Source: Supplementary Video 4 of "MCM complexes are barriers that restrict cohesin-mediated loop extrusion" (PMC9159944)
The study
The authors ask whether MCM, the ring-shaped replicative helicase complex loaded on DNA at replication origins, affects cohesin. Besides work in mouse zygotes, human cells and simulations, they image single purified proteins on DNA by TIRF microscopy.

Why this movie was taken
It is the no-MCM condition of the single-molecule assay at high salt (0.5 M NaCl). No cells are filmed. A linear DNA of about 21 kb, carrying one yeast origin (ARS1), is tethered to the slide at both ends. Purified human cohesin (STAG1, fluorescently labelled on SCC1) is bound to it, free protein is washed out, and imaging is done without buffer flow. Four panels, left to right: DNA (blue, SYTOX Orange, stained after imaging according to the methods), MCM channel (magenta, no MCM in this condition), cohesin (green), and merge. A clock in seconds is printed at top left, running from 0.00 to 215.28 s. No scale bar.

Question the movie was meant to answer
How does cohesin behave along the DNA over time at high salt when no MCM is present?

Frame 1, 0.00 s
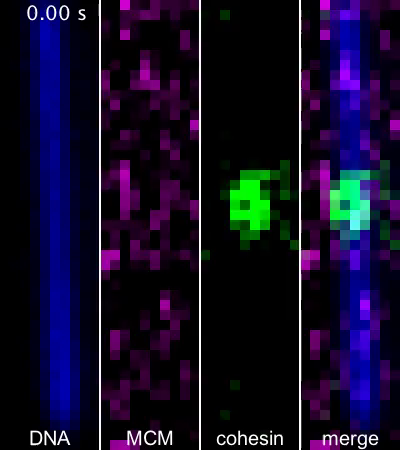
The system is a single cohesin complex, or possibly a few, on one stretched DNA molecule of about 21 kb held at both ends. Cohesin is a ring built from SMC1, SMC3 and SCC1, with STAG1 bound to SCC1. In other work, rings that entrap DNA resist high salt, whereas contacts relying on electrostatic attraction are stripped off. At 0.5 M NaCl, with free protein washed out, the cohesin that remains is therefore probably encircling the DNA. Such a ring should be able to slide along the duplex, driven by thermal collisions, without letting go. With no buffer flow to push it, any movement should report mainly diffusion, and the experiment asks how freely cohesin travels when no MCM is loaded at the origin to obstruct it.

At the start, cohesin occupies one place, slightly to one side of the DNA's midpoint, where its labelled SCC1 gives a single compact signal overlapping the duplex; the rest of the DNA carries no comparable signal. The MCM channel holds only scattered background on and off the DNA, as expected without MCM. The DNA was stained after imaging, so it marks the track rather than its moment-to-moment state. One frame cannot show whether cohesin is sliding or paused, nor how many complexes are in the spot.

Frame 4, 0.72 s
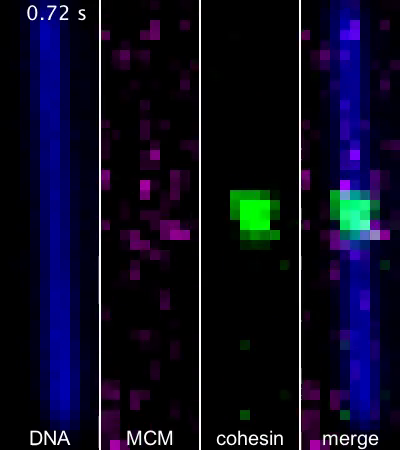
Cohesin is sliding back and forth along the DNA while staying bound to it. In the first 0.36 s it travels roughly a fifth of the visible duplex, about 4 kb if the whole 21 kb is in view, crossing the midpoint. By 0.72 s it has come most of the way back, so the two endpoints alone would suggest it had barely moved. The quick reversal without flow fits thermal diffusion of a ring around the duplex. A motor would be expected to keep one direction, and loop extrusion measured elsewhere, at roughly 1 kb per second, is much slower than these steps.

At the far point the SCC1 signal is drawn out along the DNA, probably because cohesin moved during the exposure. Release and rebinding cannot be strictly excluded, but are unlikely at 0.5 M NaCl with free protein washed out. Three positions are still too few to establish a random walk.

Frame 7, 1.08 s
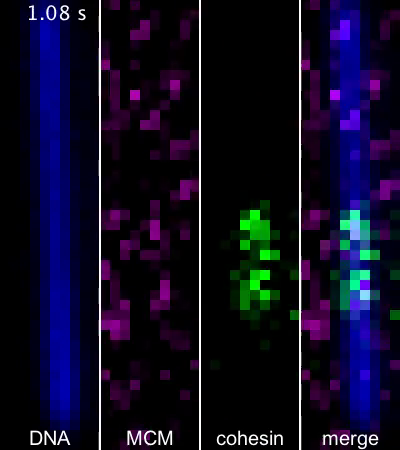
Cohesin is still moving along the DNA, now fast enough that one exposure records it over a stretch rather than at a point. At 0.72 s the labelled SCC1 sat in a compact spot near the midpoint. By 1.08 s the signal covers about a quarter of the visible duplex, is patchy, and its centre has shifted by about a tenth of the duplex, or 2 kb. A ring that diffuses during the exposure would spread its photons this way, with brighter patches where it lingered by chance.

The signal has two main clusters with a weaker stretch between them, so two complexes that overlapped earlier and have now separated remain possible. If they stay apart and each becomes compact, that would favour two rings; a return to one spot would favour a single mobile ring. Either way, the signal stays on the duplex, as expected for cohesin that slides without letting go.

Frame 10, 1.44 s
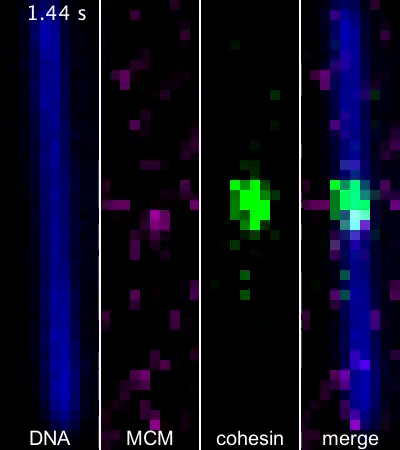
Cohesin has gathered back into one compact spot near the middle of the DNA, which supports a single mobile ring over two separated ones. The patchy SCC1 signal seen at 1.08 s has been replaced by a dense spot about half as long. Its centre has shifted back by a bit more than a tenth of the visible duplex, roughly 2 to 3 kb, again reversing direction. The complex probably wandered less during this exposure, so its photons piled up in one place. Two rings that met again would look similar, so this is not proof.

Two weak specks remain where part of the earlier signal lay; they could be a brief visit during the exposure or just noise. Alternating between spread and compact within 0.36 s suits thermal sliding, whose net displacement varies by chance. A pause at the origin is not needed to explain it, and specks in the MCM channel near cohesin are background, as no MCM was added.

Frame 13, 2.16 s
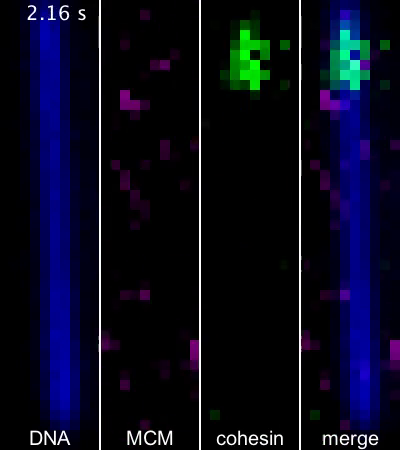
Cohesin has swept across most of the DNA, by far its largest excursion so far. From near the middle at 1.44 s it moved toward one tethered end by 1.80 s, about 8 kb. By 2.16 s it was near the opposite end, a net 15 kb or so in 0.36 s. At roughly 40 kb per second and with a reversal, this is not loop extrusion; it fits thermal sliding, although the last step is large even for fast diffusion. Release and rapid rebinding elsewhere on the DNA would give the same jump, but remain unlikely at this salt.

Each exposure holds one SCC1 cluster, and the DNA it left is empty, which strengthens the case for a single mobile unit; two rings would have to move together. No trail marks the crossing, so its path was not captured. If cohesin slid, it traversed most of the sequence without a lasting block, as expected with no MCM loaded.

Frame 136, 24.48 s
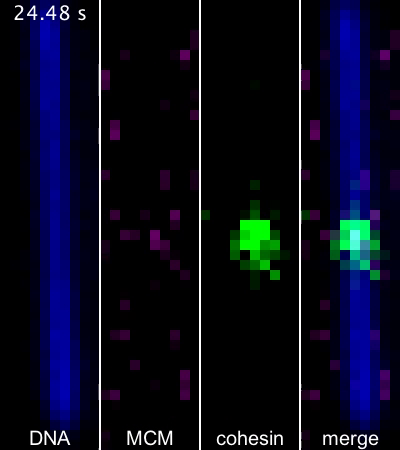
Cohesin visits both tethered ends more than once in the next 22 s without being lost, as expected of a ring that entraps the DNA, slides freely and is stopped by the anchors. It first stays within about 4 kb of the end reached at 2.16 s for some 2 s. It then leaves it and wanders, crossing the midpoint about a dozen times and coming back to within 2 to 3 kb of that end at 13.68 s. It crosses to the opposite end by 16.56 s and touches it again at 20.16 s. It then swings 13 kb inward in 0.72 s, and is back at that end by 22.68 s and just past the midpoint at 24.48 s.

The many reversals, several of them far from either tether, argue against a motor, and the repeated crossings show no lasting barrier. The brief stays at an end need not mean capture, because cohesin leaves each time. The labelled SCC1 nearly always forms one cluster, favouring a single mobile unit, and retention at 0.5 M NaCl despite this mobility fits entrapment.

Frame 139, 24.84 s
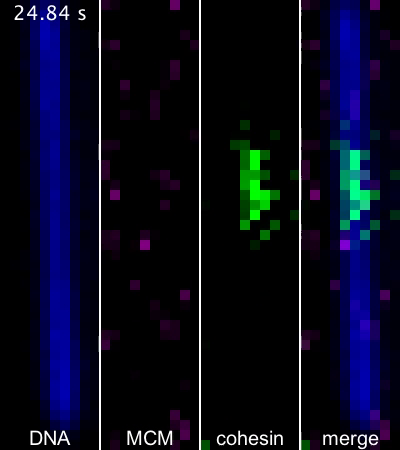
Cohesin is still sliding as fast as it did in the first second, so about 24 s at 0.5 M NaCl has neither freed nor immobilised it. Within 0.36 s the centre of the labelled SCC1 signal shifts by a little over a tenth of the visible duplex, roughly 2 to 3 kb, crossing the midpoint. That matches its early short steps and is well above the roughly 1 kb per second measured elsewhere for loop extrusion.

The compact spot has become a narrow streak along the DNA, with its bright part covering about a fifth of the visible length, or 4 kb. The ring probably wandered over this stretch during the exposure, spreading its photons unevenly. The streak is nearly continuous, so it gives no clear sign of two separate complexes. The place cohesin left is now almost empty, and this return to rapid movement argues against stable capture near the midpoint.

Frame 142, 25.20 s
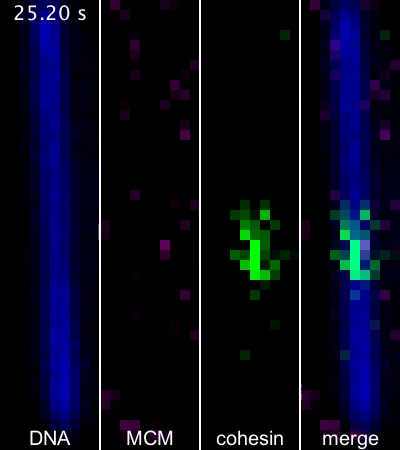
Cohesin reverses again and slides back across the DNA's midpoint, as expected of a ring pushed by thermal collisions rather than driven one way. In 0.36 s the centre of the labelled SCC1 signal shifts by about 15% of the visible duplex, roughly 3 kb, undoing the previous move. Two opposite steps of similar size in a row leave little net displacement, so cohesin's local mobility is much greater than its net progress suggests.

The bright core has shortened from about a fifth to about an eighth of the visible duplex, with a weaker, patchy tail on the side it came from. The ring probably spent the early part of the exposure there, then lingered where the core lies, though photon noise could also make such a tail. Unlike the 15 kb jump near 2 s, the two successive signals overlap along the DNA, which fits continuous sliding without needing release and rebinding. Again there is only one cluster.

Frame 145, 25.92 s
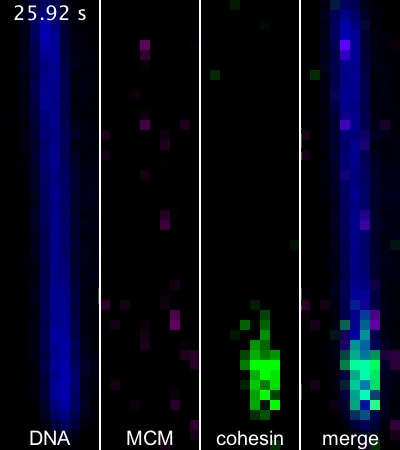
Cohesin slides back to a tethered end of the DNA, the one it visited near 20 and 22.7 s, in two unequal steps, as expected of thermal diffusion. It first drifts only about 5% of the visible duplex, or 1 kb, by 25.56 s, then covers roughly a quarter, about 5 kb, by 25.92 s. Together with the preceding move, this makes three steps in the same direction. A random walk often produces such short runs, and the uneven step sizes do not suggest a steady motor.

After the large step, the labelled SCC1 has a weak tail pointing back along the DNA, reaching the edge of the stretch it occupied at 25.56 s. The ring probably passed through there early in the exposure, which favours sliding over release and rebinding. Its dense part lies close to the tether and the midpoint region is empty, so there is still one mobile unit. The anchored end probably limits further travel, as it seemed to on the earlier visits, when cohesin came away from it still bound.

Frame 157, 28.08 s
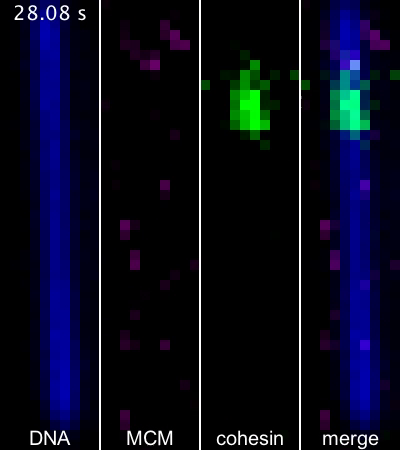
Cohesin turns back from the tethered end instead of escaping there, then slides through the midpoint into the opposite half, which supports a ring that encircles the DNA and is retained by its anchored ends. For about 0.7 s it stays close to the tether, and at 26.28 s its SCC1 signal reaches the visible end of the duplex. It then moves away in steps of roughly 2, 1.5, 3.5 and 6 kb per 0.36 s, finishing about 13 kb away, over half the visible DNA.

The widely varying steps fit diffusion better than a steady motor. Four in the same direction are not unusual for a random walk, especially one starting beside an end that allows movement only inward. SCC1 is compact during the smaller steps, but at 27.72 s it is smeared over about a quarter of the duplex, spanning the midpoint. That patchy streak probably records cohesin in transit, favouring sliding over release and rebinding, and the crossing shows no lasting block.

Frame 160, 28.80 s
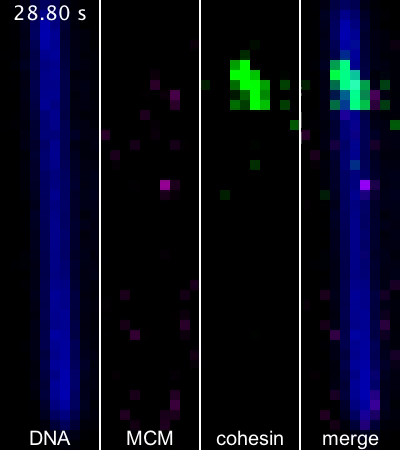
Cohesin reverses twice within 0.72 s while staying on the DNA, ending the run of same-direction steps that had carried it away from the far tether. This supports thermal sliding over a steady motor. It first slides back about 10% of the visible duplex toward the midpoint, roughly 2 kb. It then returns and overshoots by about 15%, or 3 kb, leaving a net shift of only about 1 kb toward the nearer end. Both turns occur away from the anchored ends, so cohesin does not need an end to turn it around.

At 28.44 s the labelled SCC1 is patchy along the DNA, with a few weaker pixels toward the midpoint, probably because the ring wandered during the exposure. By 28.80 s it is a more compact cluster with no trail, and the stretch it left is nearly empty, which again suggests one mobile unit. The bright single-pixel speck in the MCM channel lies apart from cohesin and is background, so it cannot explain either turn.

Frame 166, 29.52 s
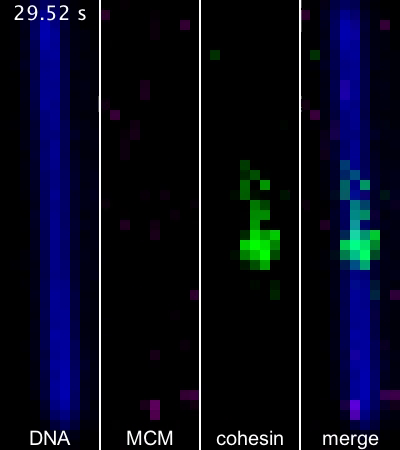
Cohesin reverses once more and slides about 8 kb back across the DNA's midpoint in 0.72 s, again turning well short of the tethered end. It makes two steps of similar size, each a little under a fifth of the visible duplex, or roughly 4 kb. Two similar steps in one direction could suggest a motor, but about 10 kb per second is far above reported loop-extrusion rates, and the earlier reversals make chance diffusion the better reading.

At 29.16 s the labelled SCC1 is patchy over about a fifth of the DNA. By 29.52 s it has a dense front just past the midpoint and a weak tail reaching back into the stretch it had just occupied. The ring probably crossed that DNA early in the exposure and then lingered at the front. This near-continuous trail favours sliding over release and rebinding, and shows no lasting barrier at the midpoint. The region occupied at 28.80 s is empty, consistent with one mobile unit.

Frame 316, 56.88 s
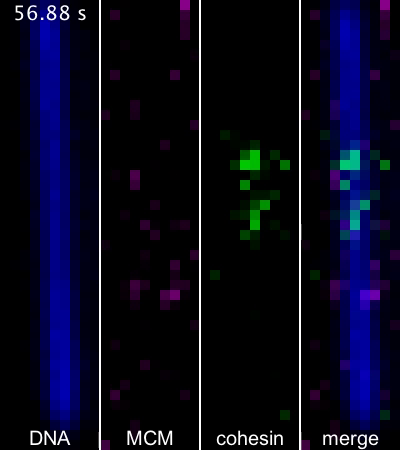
Cohesin remains on the DNA after nearly a minute at 0.5 M NaCl and reaches both ends again, crossing the midpoint about 20 times on the way, as expected of a ring that entraps the duplex yet slides freely. It comes to within about 3 kb of the end opposite the one it reached near 26 s at 33.5 and 34.20 s, then covers 14 kb the other way in 0.72 s. After some 12 s of wandering, mostly across mid-DNA, it touches the end reached near 26 s at 49.3 to 51.8 s. By 52.92 s it has swept 13 kb back, and it visits the opposite tether three times between 54.0 and 56.52 s. It finishes about 1 kb to that side of the midpoint.

These rapid sweeps, broken by reversals in both directions, leave no steady drift for a motor to explain.

SCC1 is dimmer from about 30 to 43 s and then recovers, so this was not permanent loss of label; a fluorophore going temporarily dark or a change in focus are possible causes. The two patches at 56.88 s, 2 to 3 kb apart, are probably one unit smeared during the exposure.

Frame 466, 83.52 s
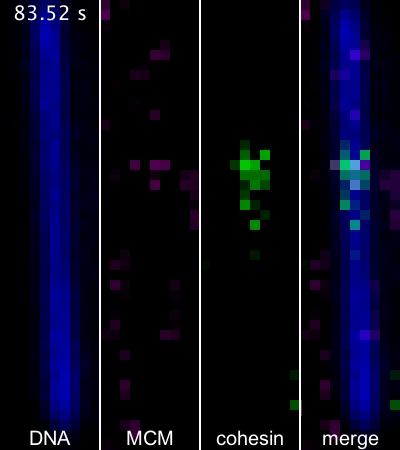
Cohesin shuttles between the two ends and is lost at neither, which strengthens the picture of a ring that slides freely but is retained by the tethers. It comes within about 2 kb of the end reached near 26 s at 63.72 s, and of the opposite end at 68.04 and 68.76 s. In the next 1.08 s it crosses almost the whole duplex, about 18 kb, to lie at the end reached near 26 s by 69.84 s. A second end-to-end trip takes it from the opposite tether at 75.60 s back to that end by 77.40 s. It finishes on the far side of the midpoint, near where it began. Each long trip is caught at intermediate positions, so sliding explains it without release and rebinding.

The labelled SCC1 splits clearly at 72.72 and 73.80 s, yet is one cluster in the exposure between them and in those that follow. A fast ring caught in transit fits this better than two rings.

From about 79.5 s the SCC1 signal is roughly a third dimmer. Loss of one of several fluorophores could cause this, but an earlier dimming reversed.

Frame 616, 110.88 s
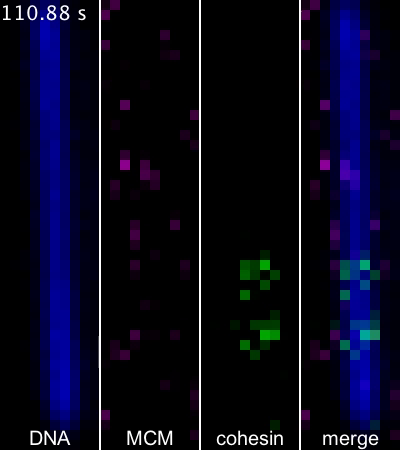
Cohesin is still bound and still sliding freely after almost two minutes at 0.5 M NaCl, crossing the midpoint more than 20 times and visiting both ends. It touches the end reached near 26 s at 85.32 and 87.12 s, lies near the opposite end at 93.96 s and is back by 97.20 s. It appears close to that end again at 101.52 s, but in between it has been 12 to 13 kb away, so this was a return and not a stay. It then spends most of 103 to 110 s in the other half, coming within about 2.5 kb of the far tether twice. From 109.44 s it sweeps about 15 kb in 0.72 s, and turns back a few kilobases by 110.88 s.

The repeated crossings show no lasting barrier anywhere along the duplex.

At 110.88 s the labelled SCC1 forms two weak clusters about 3 kb apart. One ring lingering at two places during the exposure would explain them, and because similar splits heal in the next exposure, this is likelier than two rings. SCC1 stays dimmer than in the first minute, so part of the label may have been lost.

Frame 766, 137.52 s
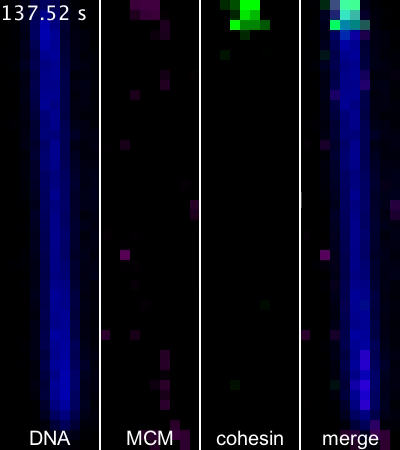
Cohesin remains bound after more than two minutes at 0.5 M NaCl and keeps returning to the end opposite the one it reached near 26 s, as a freely sliding ring retained by the tether would. It stays within about 3 kb of that end from 113.40 to 115.20 s, then shifts about 11 kb inward by the next exposure, so it was not captured. It comes back close to the same end at 117.0, 123.1 to 123.5 and 132.5 to 133.2 s, and its SCC1 signal reaches the visible end at 137.52 s.

Between these visits it crosses the midpoint many times, so nothing blocks it there. For these last 24 s, however, it never enters the third of the DNA nearest the other tether. A ring diffusing this fast would usually return sooner, but such an absence can arise by chance, and one episode is too little to suggest an obstacle.

At 115.20 s a weaker SCC1 patch lies about 5 kb from the main one, then disappears, as expected of one ring starting to move during the exposure. SCC1 dims further near 123 s.

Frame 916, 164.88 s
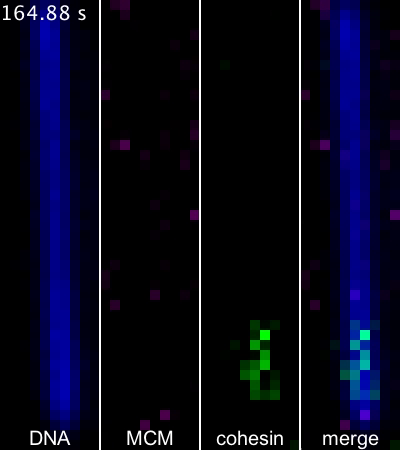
Cohesin leaves the tethered end it had reached at 137.52 s, so it was not captured there, and after 165 s at 0.5 M NaCl it still roams nearly the whole DNA. Its largest step here carries it 12 to 13 kb, from near that end to past the midpoint, between 141.84 and 142.20 s. It returns to within about 2.5 kb of the end several times from 147.2 to 150.84 s, then moves into the last quarter of the DNA at the other side for about 2.5 s. From there it covers 11 kb in one step by 155.16 s, makes one more return trip, and is back at the first end at 159.5 to 160.6 s. It finishes some 16 kb away, close to the opposite tether.

The long excursions leave no sign of a pause near the midpoint or of a lasting barrier, and the stays at either end are brief. The exposures with scattered SCC1, such as 151.20 s, lie within fast movement, as expected of a ring sliding while the light was collected. Clear splits at 157.32 and 158.04 s do not persist, which again fits one mobile unit.

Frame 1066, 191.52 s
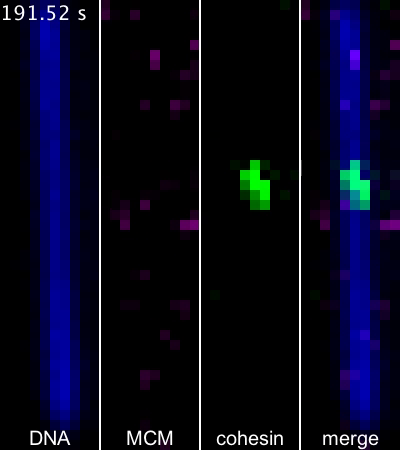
Cohesin makes repeated long excursions between the two halves of the DNA, still bound after more than three minutes at 0.5 M NaCl. For the first few seconds it stays mostly in the half it had reached by 164.88 s. It then crosses and recrosses, lying within about 3 kb of the opposite end at 176.0 s, near the end reached near 26 s at 178.56 s, and at the opposite end again at 181.08 s. After about 2 s spent 5 to 8 kb from that tether, it travels the other way and touches the end reached near 26 s at 188.64 s. By 190.8 s it is back near the opposite end, and by 191.52 s it lies just short of the midpoint.

Its local stays last only a second or two and are each followed by a long excursion, as chance wandering would produce, so neither half holds it. The SCC1 signal stays a single cluster in almost every exposure and keeps roughly half to two-thirds of its brightness in the first minute. Some label has probably been lost, but enough remains to show that the same unit is still moving.

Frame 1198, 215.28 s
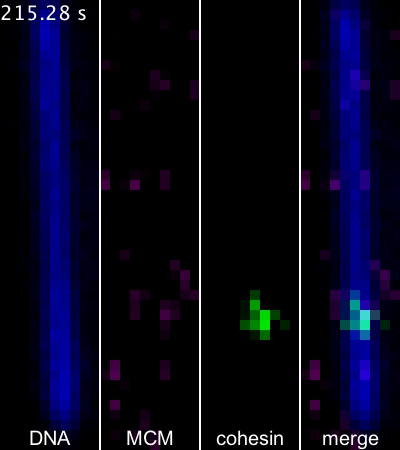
Cohesin ends the recording as it began, bound to the DNA and sliding freely after 215 s at 0.5 M NaCl. By 195.84 s it is about 3 kb from the end opposite the one it reached near 26 s, having first swung most of the way toward the latter. Its fastest full crossing comes at 202.68 to 203.40 s, when it covers 18 kb in 0.72 s, with one exposure catching it midway. That fits sliding along the duplex.

From 205.56 to 212.4 s it keeps mostly to the last quarter of the DNA beside the end reached near 26 s, with brief excursions inward. Its longest spell within 3 kb is about 3.6 s, no more than a random walk of this mobility produces by chance, and it then moves back to the midpoint, so it was not captured. It finishes about 5 kb from that end as a compact cluster, dimmer than before, probably from loss of label.

Without MCM, this cohesin meets no lasting barrier, including wherever ARS1 lies. Retention fits a ring entrapping DNA, but the movie does not show the topology directly, and this is one molecule; whether MCM blocks sliding needs the matching condition.

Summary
Cohesin (SMC1, SMC3, SCC1, with STAG1) can form a ring around DNA. In other work, human cohesin that resists 0.75 M NaCl is released when either the DNA or SCC1 is cut, and diffuses rapidly without needing ATP [PMC5167347]. Here, with 0.5 M NaCl, free protein washed out and no flow, labelled cohesin stayed on one doubly tethered duplex throughout, visible in every exposure. It shifted and reversed within the first 0.72 s, then made a net jump of about 15 kb between 1.80 and 2.16 s. Its median step was about 2.7 kb per 0.36 s, and this mobility did not decline. It visited both ends many times, crossed the midpoint more than 100 times, and was found along the whole visible DNA without a preferred stopping place. It sometimes went from one end to the other in about a second, as at 68.76 to 69.84 s and 202.68 to 203.40 s. Thermal sliding of a ring explains the reversals and uneven steps better than a motor; loop extrusion runs at about 1 kb per second [PMC8313234].

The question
At high salt without MCM, cohesin moves rapidly in both directions over nearly the whole DNA, without lasting arrest or visible loss. For this molecule the movie answers clearly: frames at 0.00 to 2.16 s and 24.48 to 29.52 s show fast steps and reversals; those at 26.28, 70.20 and 137.52 s show the ends being reached; and 215.28 s shows retention. In the companion high-salt movie with origin-bound MCM, cohesin stays on one side of MCM, about a third of the way along the DNA, so confinement would have been visible here. The movie answers only partly how cohesin moves: sliding fits best, but entrapment is inferred, and hops within an exposure could be missed. One molecule cannot give a population behaviour.

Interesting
1. The steps fit diffusion at roughly 30 kb² per second between reflecting ends. That explains steps up to about 12 kb and stays of a few seconds, but the 15 kb jump (2.16 s) and about 30 s without entering one end third (112.5 to 142 s) are both unusual. Steps are nearly twice as long as in the companion 0.15 M NaCl movie without MCM, so weaker DNA contacts at high salt may speed sliding. Low confidence from one molecule each; faster imaging of many molecules at several salt concentrations would test this.

2. Cohesin reaches the ends again and again yet stays on, so the tethers probably block its escape, as expected for a closed ring. Moderate to high confidence, given the cutting experiments in other work; repeating them on molecules from this assay would settle it.

3. SCC1 signal dims reversibly from about 30 to 43 s, then lastingly from about 79.5 s and further near 203 s. More than one fluorophore may therefore be present. Well-separated patches are rare, never persist into the next exposure, and would appear in over half the exposures if two rings moved independently. Any second complex would have to travel with the first. Low confidence, because display saturation and motion blur alter brightness; bleaching-step counts on raw data and two-colour cohesin mixtures would help.

